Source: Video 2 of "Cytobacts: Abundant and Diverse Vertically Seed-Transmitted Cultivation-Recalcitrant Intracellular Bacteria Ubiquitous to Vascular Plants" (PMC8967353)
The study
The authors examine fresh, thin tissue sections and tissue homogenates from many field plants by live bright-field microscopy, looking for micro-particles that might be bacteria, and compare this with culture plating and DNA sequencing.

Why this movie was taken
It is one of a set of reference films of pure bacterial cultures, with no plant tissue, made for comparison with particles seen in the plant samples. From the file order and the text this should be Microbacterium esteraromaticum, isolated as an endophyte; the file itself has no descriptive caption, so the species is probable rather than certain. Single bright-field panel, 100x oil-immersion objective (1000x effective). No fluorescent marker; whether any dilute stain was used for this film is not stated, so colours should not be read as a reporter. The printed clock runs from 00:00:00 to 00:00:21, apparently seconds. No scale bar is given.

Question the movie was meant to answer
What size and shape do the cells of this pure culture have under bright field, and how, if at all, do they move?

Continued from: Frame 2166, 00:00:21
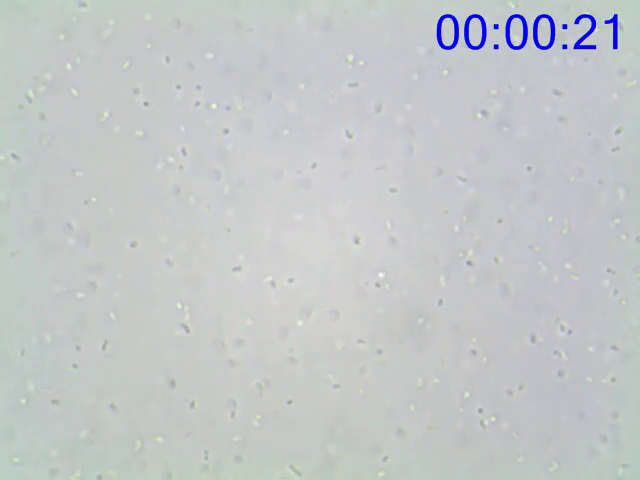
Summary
The system is a suspension of single bacteria, probably *Microbacterium esteraromaticum*. A stiff wall keeps each cell a rigid rod while water moves it in two ways: liquid flow carries neighbours together, and thermal collisions turn and scatter them.

From 00:00 to about 00:11, the followed layer drifts at roughly two to three body lengths per second along a shared oblique heading. Speed differs with depth: bright-profiled cells are faster than dark ones at first, equal near 00:09–00:10, and slower from 00:11. The focus has probably crossed the fastest layer of a stream and approached one glass surface. Transport fades from 00:13, almost vanishes at 00:16–00:17 beside fixed material on or near the glass, and returns to its early speed by 00:19 as the focus moves back into free liquid. The stream itself need not have changed. Around the shared drift, spreading grows in proportion to time, as diffusion predicts. No division was seen.

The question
The movie answers partly. Shape is fairly clear: most cells are short single rods, about twice as long as wide and up to about two and a half times when lying flat, best seen at 00:15 and 00:17. Dots are often rods seen end-on, as turning cells show at 00:14. A minority look bent, paired or beaded, but overlap can mimic these forms. Without a scale bar, size can only be inferred. If the jiggling is purely thermal and the liquid is water-like, its strength corresponds to rods of roughly 1.0–1.2 micrometres, close to a non-motile relative, *M. gorillae*, at 1 by 0.5 micrometre (PMC4832456).

Motion is passive for the population: shared drift plus Brownian scatter and tumbling. Cells swimming steadily at about three body lengths per second would have stood out; slower or rare swimming could be missed. One faint cell at 00:09–00:10 outran its neighbours for about a second and remains unexplained. Some *Microbacterium* strains do swim, and one carries flagellar genes (PMC3868852), so flagella are not excluded here.

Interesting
First, about a third of the tracked dark profiles are almost motionless at 00:16–00:17, while others still diffuse. Confidence that some cells are held near the glass is fairly high, but whether by adhesion is uncertain. Gentle flow at a fixed focus, comparing untreated with passivated glass, would test adhesion.

Second, a few bent or two-lobed forms turn as one unit (00:14, 00:18). They could be daughters still joined after division, as in related actinobacteria. Confidence is low to moderate, because the row that separated at 00:13 shows how chance alignment misleads. Membrane and cell-wall dyes, with time-lapse over several generations, would show septa and how daughters separate.

Third, a longer form keeps its place and angle at 00:14–00:18. It is two to three cells long and wider than the rods, and another long body is fixed nearby, so residue on the glass seems likelier than an undivided cell; confidence is low. DNA and membrane staining would separate these, and growth on a thin agar pad would show whether it divides.

